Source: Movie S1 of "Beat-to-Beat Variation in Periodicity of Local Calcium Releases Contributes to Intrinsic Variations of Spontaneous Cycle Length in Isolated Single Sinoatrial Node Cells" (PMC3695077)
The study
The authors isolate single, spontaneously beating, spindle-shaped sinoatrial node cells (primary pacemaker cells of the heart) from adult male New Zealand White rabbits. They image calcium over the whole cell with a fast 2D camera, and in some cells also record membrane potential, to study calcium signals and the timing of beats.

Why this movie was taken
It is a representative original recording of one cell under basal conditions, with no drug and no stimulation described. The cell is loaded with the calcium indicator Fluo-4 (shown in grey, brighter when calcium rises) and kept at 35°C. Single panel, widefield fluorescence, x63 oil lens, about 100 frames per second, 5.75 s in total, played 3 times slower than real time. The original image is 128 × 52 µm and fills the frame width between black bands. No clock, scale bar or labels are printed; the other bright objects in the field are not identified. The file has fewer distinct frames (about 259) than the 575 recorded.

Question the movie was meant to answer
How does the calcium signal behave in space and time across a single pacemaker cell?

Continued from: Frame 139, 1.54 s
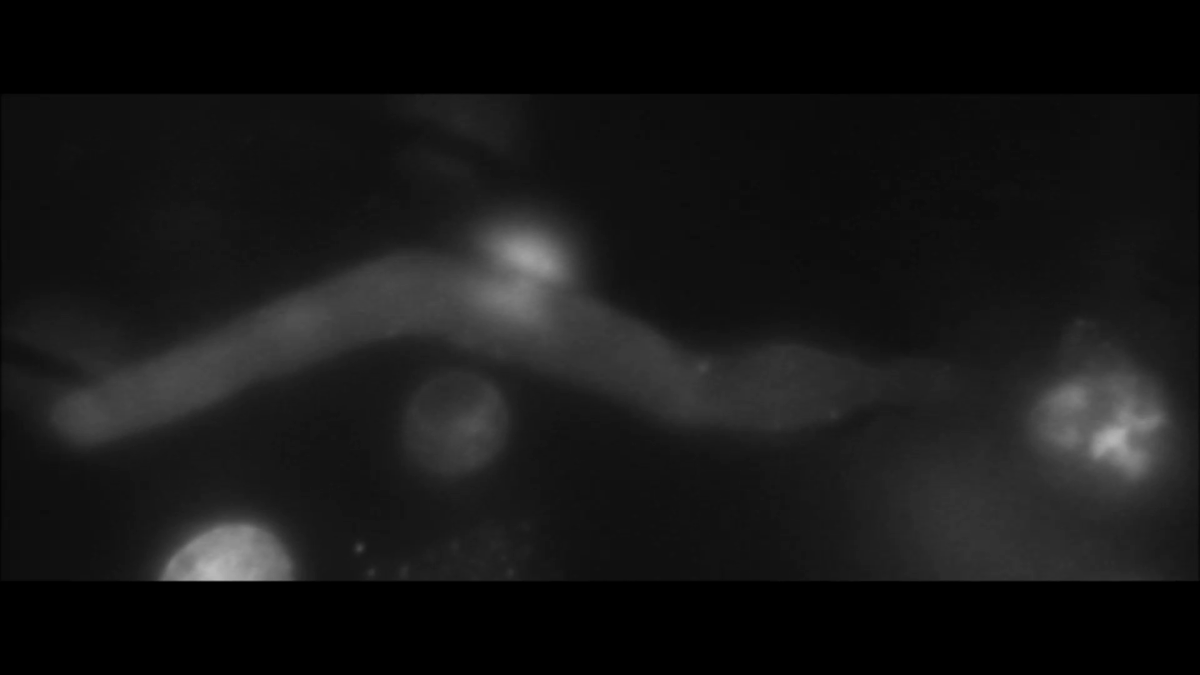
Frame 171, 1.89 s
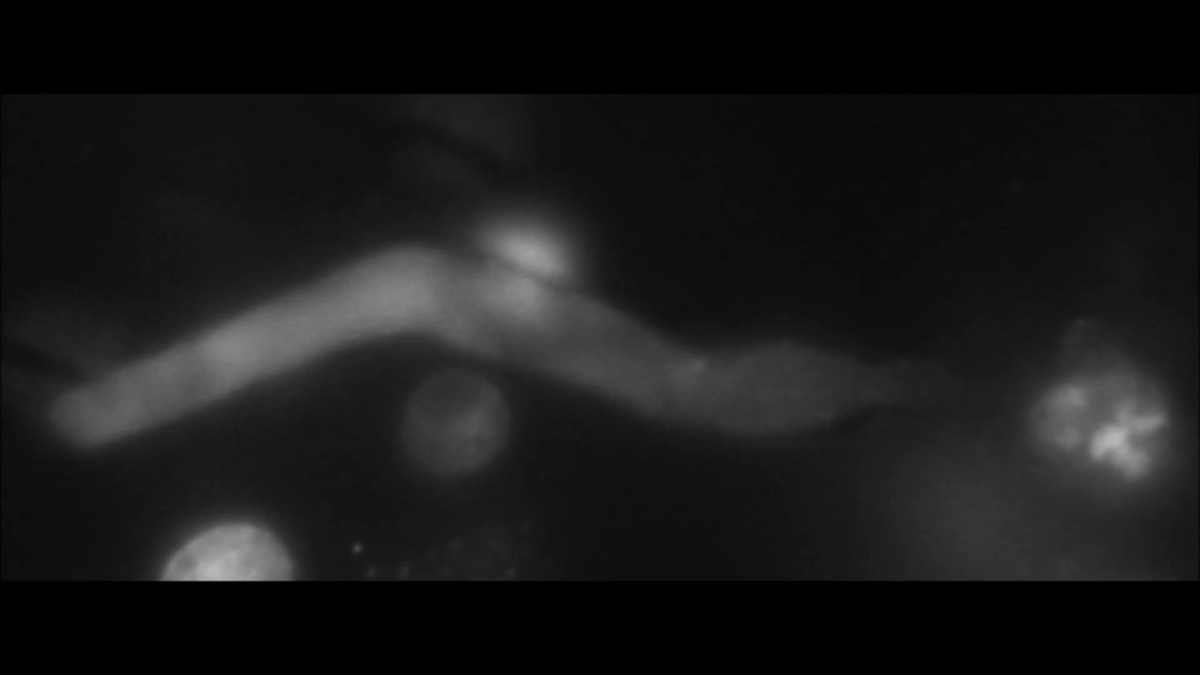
The pacemaker cell completes a whole-cell transient, clears it, then begins a new release in the long arm that spreads like a calcium wave. The 1.54 s patch grows to about 16 µm by 1.57 s, when other patches appear just before and at the narrowing; the whole cell joins near 1.59 s. At 1.63 s Fluo-4 is high in the outer arm, around the bend and into the swelling and tapered end, but lower mid-arm, where the patch began. That stretch probably released first and was already clearing or partly depleted. Fluo-4 then falls, fast at first, to a low near 1.84 s.

At 1.85 s the same arm site brightens again, so it has recovered, and by 1.87 s the patch is about 17 µm long. Its outward edge advances at roughly 0.3 mm/s and its edge toward the bend more slowly, which fits ryanodine-receptor clusters triggering their neighbours. A second patch appears separately in the outer arm at 1.86-1.88 s. By 1.89 s most of the arm is bright up to the bend, while the rest of the cell has risen only slightly. An action potential should not favour one arm for some 40 ms, which strengthens the case for spontaneous release. Onset comes about 0.31 s after the last, so local timing varies.

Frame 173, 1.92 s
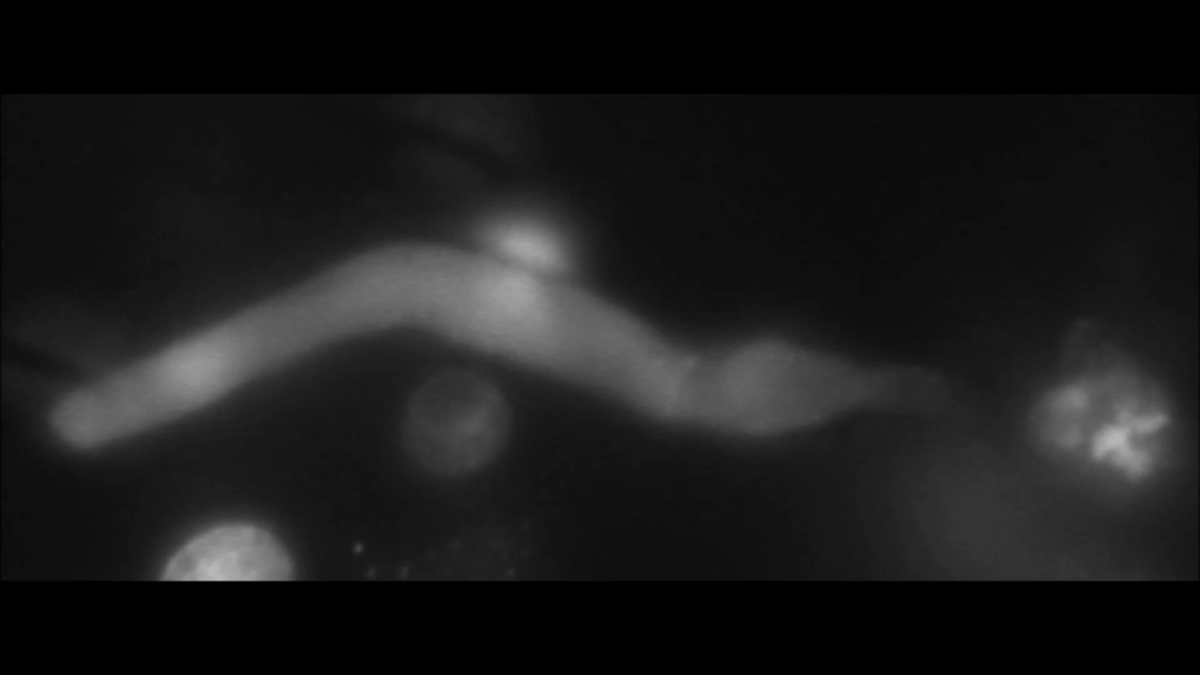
The pacemaker cell goes from a local calcium wave to a whole-cell transient, about 40-55 ms after the wave appeared. By 1.91 s Fluo-4 rises together from the presumed nucleus through the narrowing and swelling toward the tapered end, and all of it is brighter still at 1.92 s. That stretch is over 40 µm long, far too much for a wave covering a few micrometres in this time, so an action potential opening L-type channels probably triggered it. Wave first, whole cell second is what inward sodium-calcium exchange current would predict, but the order alone does not prove the wave brought the membrane to threshold. The interval since the last whole-cell rise is long, about 0.30 s, and this transient is large, as at 1.09 s.

In the outer arm, the brightest stretch moves about 6 µm toward the tip in 22 ms, roughly 0.3 mm/s, so the wave front probably continues through the triggered release. Behind it, the inner arm loses nearly half its rise while the rest of the cell is still climbing, suggesting that its release units are refractory or its store partly emptied. The swelling also shifts 1-2 µm toward the bend, probably contraction starting.

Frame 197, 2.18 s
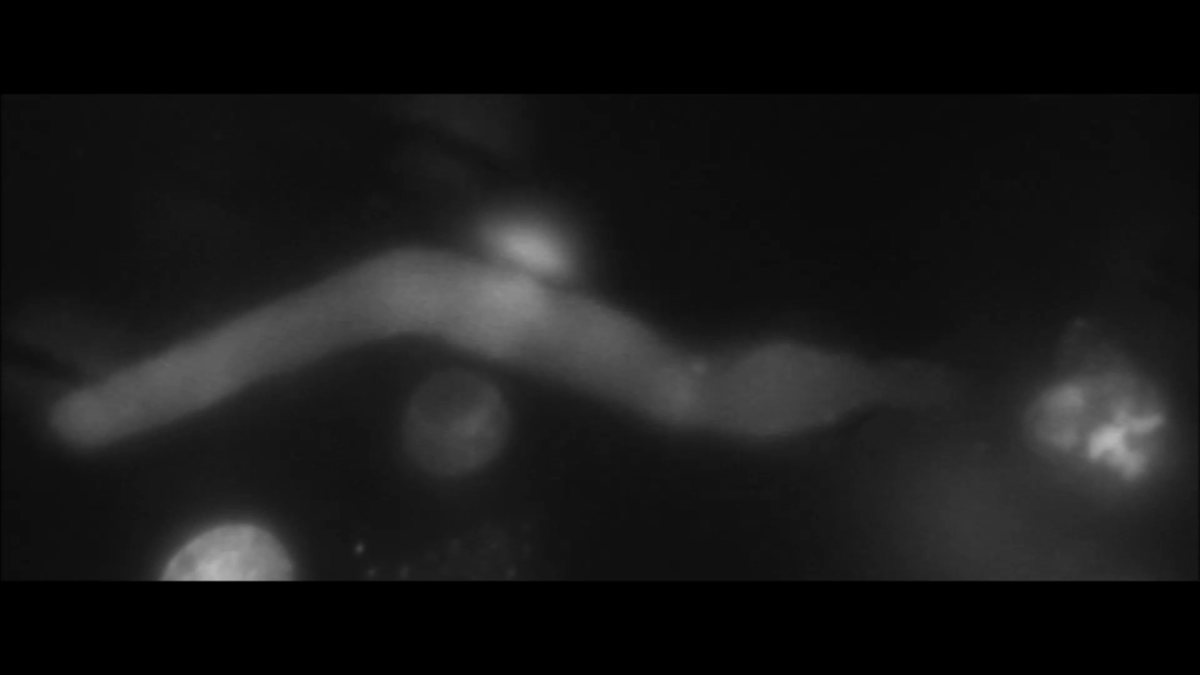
The pacemaker cell clears the triggered calcium and starts another local release in the long arm, about 70 ms before most of the cell joins. Fluo-4 falls fastest by 2.01 s and is near its low at 2.05-2.07 s. By 2.09 s the arm just before the bend brightens, the third beat in a row with early release there, so its ryanodine receptors or store probably recover soonest in this stretch of beats. At about 2.12 s the outer arm brightens with a dimmer gap of more than 10 µm between, so this is a second site rather than the first wave arriving. The far half of the cell stays low apart from a faint patch before the narrowing. An action potential should not leave half the cell nearly silent that long, which favours spontaneous late-diastolic release.

By 2.16-2.18 s the narrowing, the stretch beyond the presumed nucleus and, more weakly, the swelling have risen, probably triggered by an action potential. The transient is small and drawn out. Local onset came about 0.23 s after the last, but the whole-cell rise about 0.27 s, so early release does not fix the beat's timing by itself.

The swelling moves back 1-2 µm from the bend as calcium falls, consistent with relaxation.

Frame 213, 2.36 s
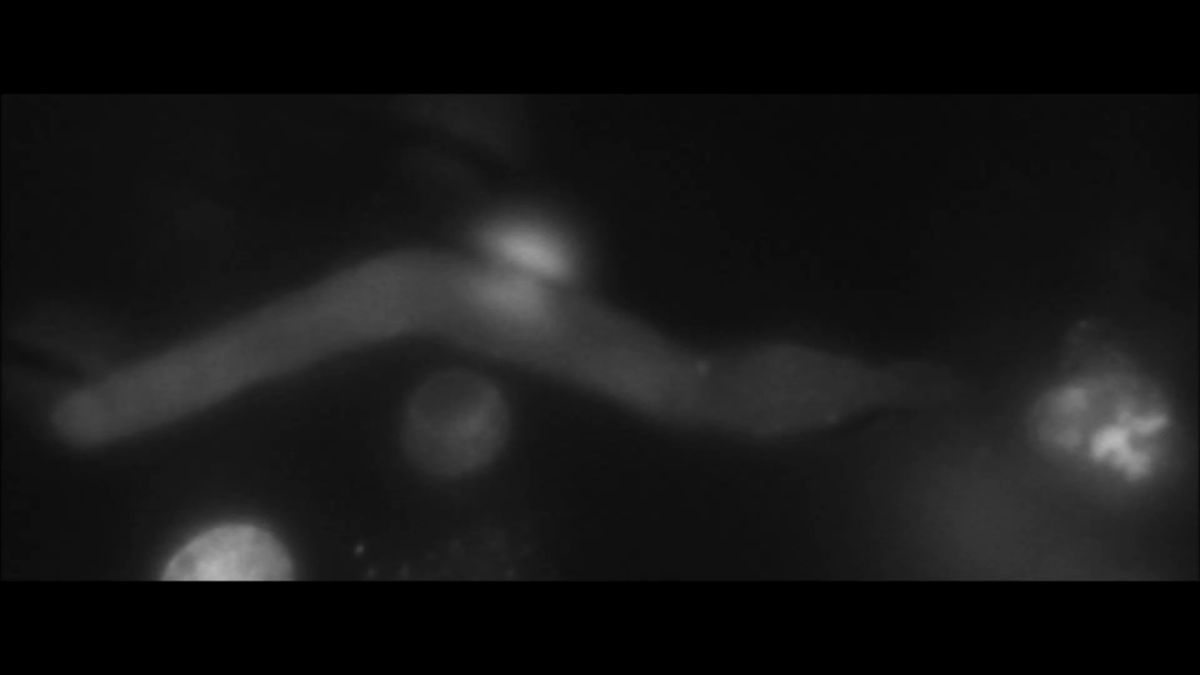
The pacemaker cell clears this beat's calcium and starts its next release at two places. Fluo-4 falls most between 2.18 and 2.24 s, then more slowly to a low near 2.31-2.33 s, the same fast-then-slow decay as in earlier beats. Clearance is again uneven: at 2.22 s the outer arm keeps a brighter stretch and the swelling is still well lit, while the bend and the stretch beyond the presumed nucleus have already dimmed. The swelling rose late, so its late fall fits, and the outer arm probably released later or for longer than the bend. The presumed nucleus barely follows the fall and stands out sharply by 2.24 s.

By 2.35 s a patch about 4 µm long brightens between the presumed nucleus and the narrowing, and by 2.36 s the arm just before the bend brightens faintly too, about 0.27 s after the last local onset. The two sites are nearly 30 µm apart with quiet cytoplasm between, too far for one wave, so they probably released independently late in diastole. The arm site is the same region for a fourth beat, but this time it is not first.

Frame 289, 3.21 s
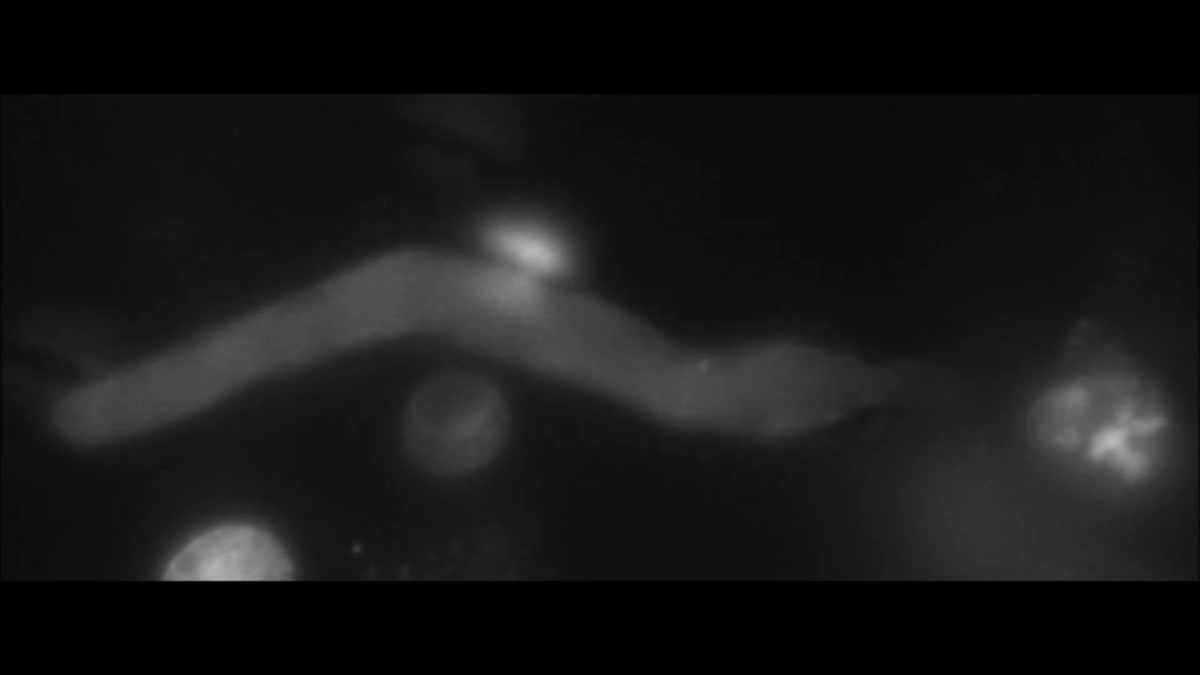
The pacemaker cell fires three more transients, near 2.39, 2.71 and 2.96 s, and is beginning a fourth by 3.21 s, with release still starting locally. After the two patches at 2.36 s, the arm leads and the whole cell is bright by about 2.43 s. The next interval is long, about 0.32 s. It ends when a patch some 5 µm long on the inner side of the bend, at 2.66 s, spreads both ways at roughly 0.25 mm/s across about 18 µm in 22 ms, before the whole cell fires a large transient by 2.72-2.74 s.

At 2.91 s the inner bend releases again, together with a patch just before the narrowing. The raised bend at 2.94 s, with its fairly sharp edge facing the dim arm, is this release spreading. By 2.98 s the cell is bright almost throughout, with the swelling weaker. A local wave followed by an action potential would fit, but the order alone cannot prove it. The outer 20 µm of the arm stays bright at 3.01 s while the inner arm and bend are clearing, so release there probably came later or lasted longer.

Clearance slows towards a low near 3.14 s. At 3.16 s the bend is early for the third beat running, and by 3.21 s Fluo-4 rises patchily along the arm and beyond the bend.

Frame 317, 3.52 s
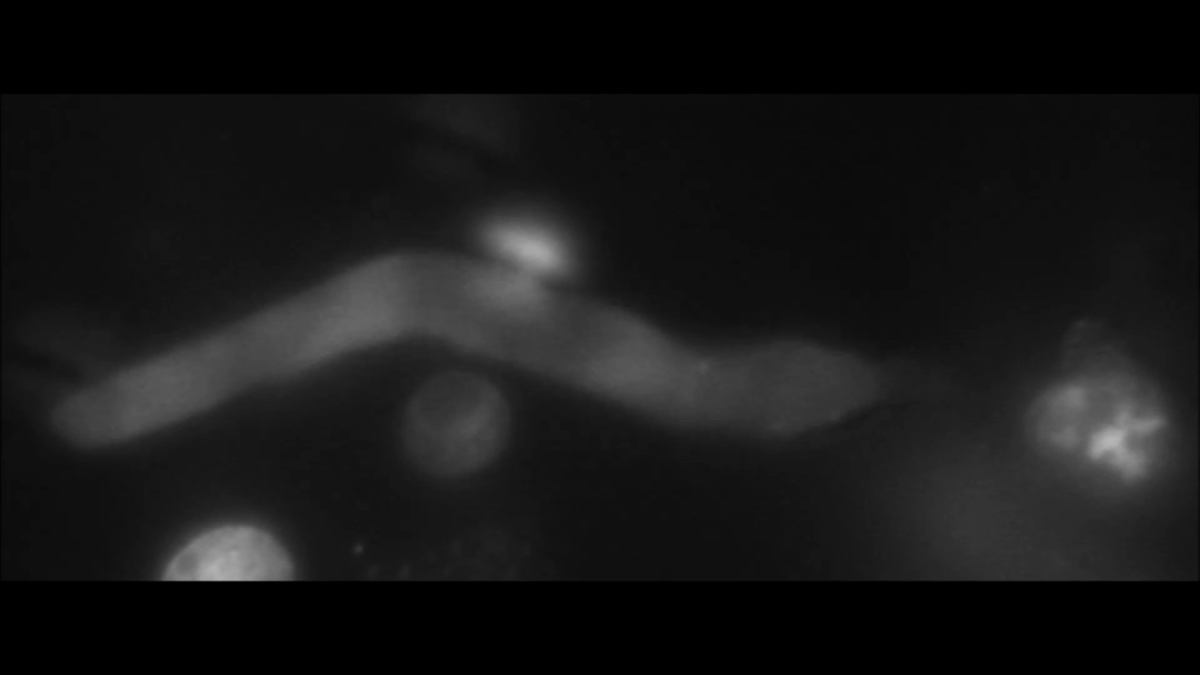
The pacemaker cell completes the transient begun at 3.21 s, clears it, and starts the next from separate release regions. By 3.27 s Fluo-4 is high nearly throughout, strongest in the outer arm and weaker in the swelling. Most of the fall is over by 3.37 s, with the outer arm again clearing last, before a slow decline to a low near 3.47 s.

At 3.49 s two patches, each about 4 µm long, appear together in the inner arm and just before the narrowing, with a weaker outer-arm patch by 3.51 s. They spread, and by 3.52 s calcium is high in the inner arm, ending fairly sharply at the bend, and around the narrowing. The bend and presumed nucleus between them remain dimmer. The two sites start more than 30 µm apart, too far for one calcium wave, so they released independently. The gap between them persists for about 30 ms, so spontaneous release late in diastole is likelier than uneven response to an action potential, though voltage would decide. This follows another long interval, which would give the store time to refill.

The clumped body barely moves through this beat, so its earlier swings were not driven by this cell's contraction.

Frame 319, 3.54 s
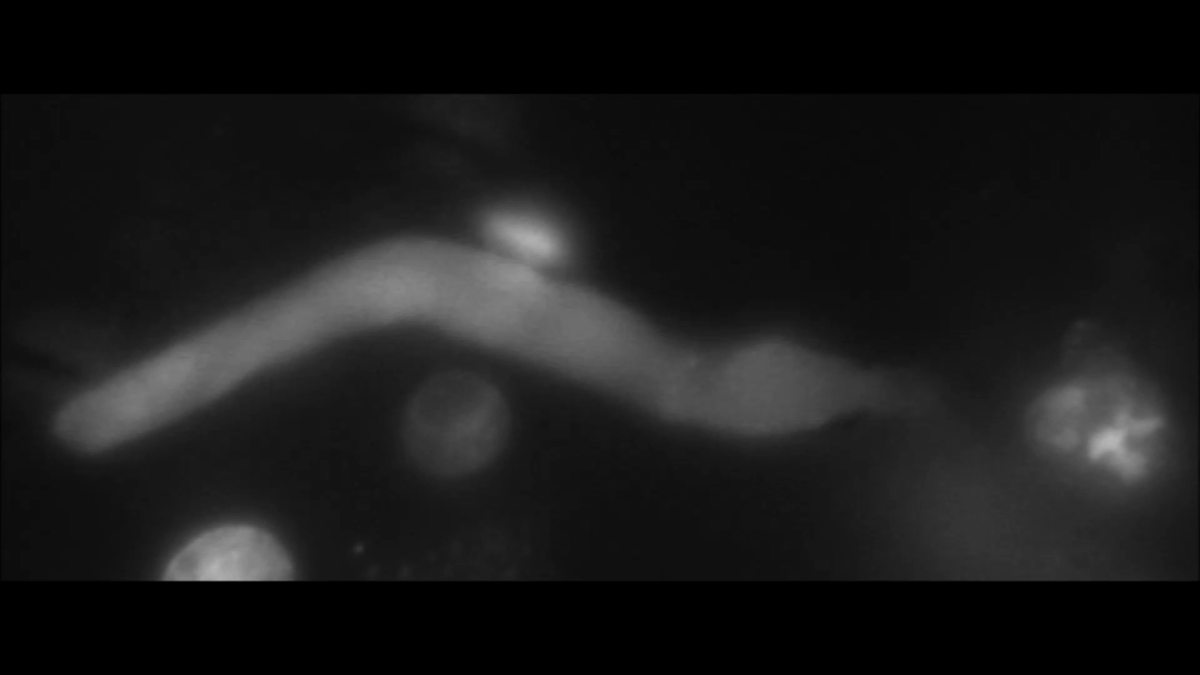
The pacemaker cell now recruits release along its whole length, closing the dim gap between the early regions within about 20 ms. At 3.53 s Fluo-4 rises together at the bend, in the outer arm and, more weakly, in the swelling, leaving a dim stretch just beyond the presumed nucleus. By 3.54 s that too has filled, and the bend is among the brightest parts. Two calcium waves meeting at the 0.2-0.3 mm/s seen in this cell could close perhaps 10 µm of the roughly 17 µm gap, but they would not lift the bend, the outer arm and the swelling at the same moment, so an action potential opening L-type channels probably triggered the rest. The early regions had been growing since 3.49 s, so the head start of about 40 ms matches that seen near 1.9 s and again suggests spontaneous release first. The transient is large, as after the other long intervals.

The swelling shifts about 2 µm toward the bend, which bows outward, again consistent with contraction beginning during the calcium rise. The swelling stays dimmest, perhaps because its release is weaker or later.

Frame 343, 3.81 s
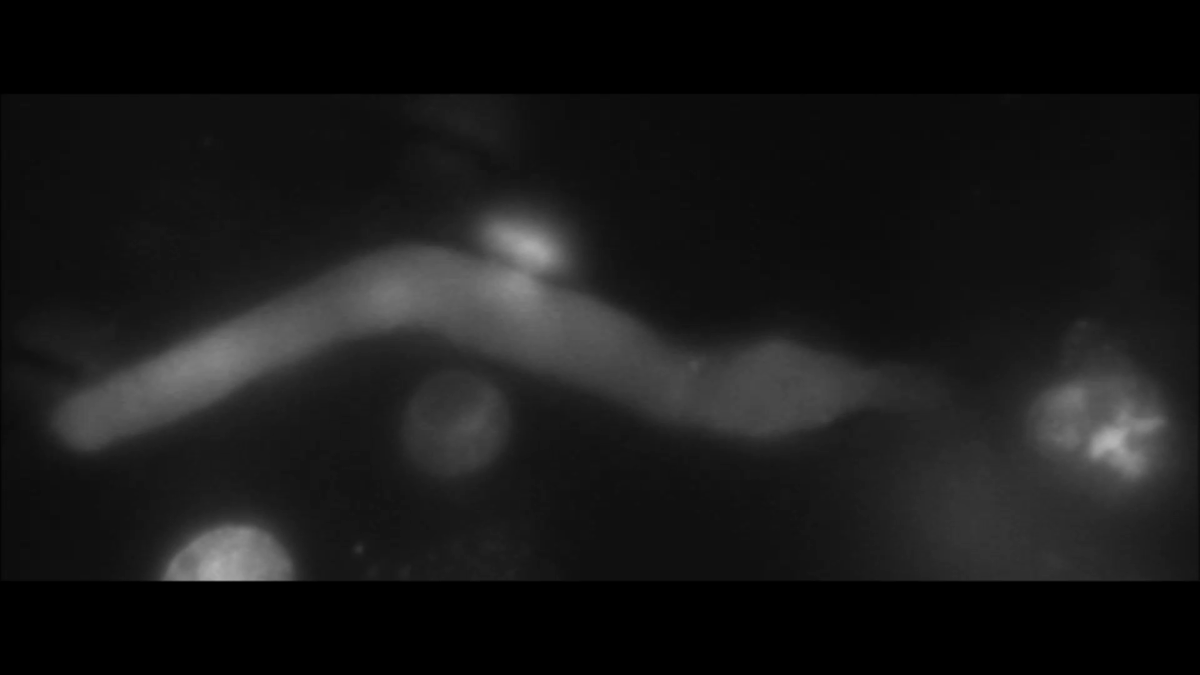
The pacemaker cell clears this transient and starts the next from nearly the same regions as the last beat. Fluo-4 drops most by 3.59 s, with the outer arm again clearing last, then drifts to a low near 3.68-3.72 s. The bend settles back by a micrometre or two and the tapered end extends as calcium falls, consistent with relaxation.

At 3.76 s the inner arm brightens first, and by 3.77 s calcium is raised there up to the bend, in the outer arm, and more weakly toward the narrowing, while the swelling stays low. This comes about 0.27 s after the matching onset at 3.49 s. The repeat suggests that these release units recover soonest. The whole-cell rise follows only about 25 ms after onset, the shortest lead of recent beats, so here the early patches could also be the first to respond to an action potential.

By 3.81 s the whole cell has risen, with the swelling again weakest. The brightest stretch, mid-arm, lies roughly between the two early arm regions, so local release there probably came later, perhaps where two calcium waves converged.

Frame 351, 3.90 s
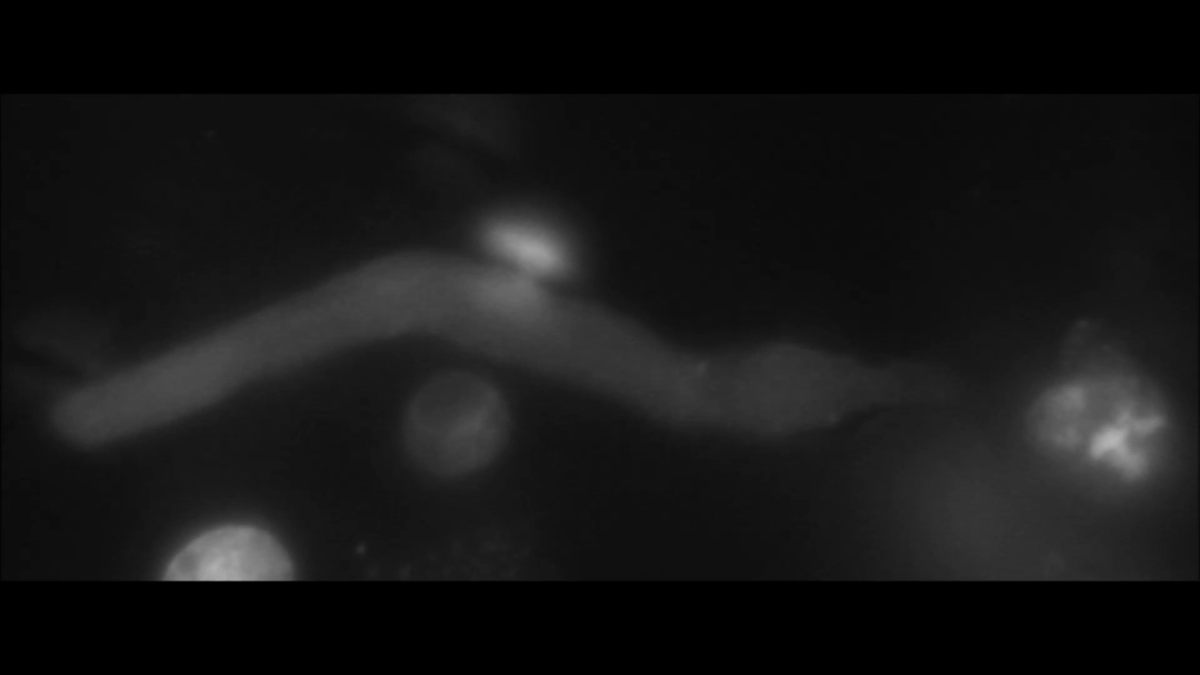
The pacemaker cell clears this beat's calcium, but release in the arm outlasts that elsewhere and its pattern briefly shifts. At 3.81-3.82 s Fluo-4 is brightest in two stretches, mid-arm and at the start of the bend, with a dimmer gap between them in the inner arm, where early release was seen. The mid-arm stretch moves a few micrometres toward the tip in this step. That fits a wave leaving depleted or refractory release units behind it better than the two converging waves I suggested at 3.81 s, although one step is thin evidence.

Both bright stretches are nearly gone by 3.84-3.86 s, when the fall is steepest; the decline then slows toward 3.90 s. The swelling still looks well lit at 3.84 s, consistent with its late rise. The presumed nucleus again fades less than the cytosol.

The bend flattens by about 1 µm and the tapered end extends, consistent with relaxation. No new local release is evident yet, about 0.13 s after the last onset.

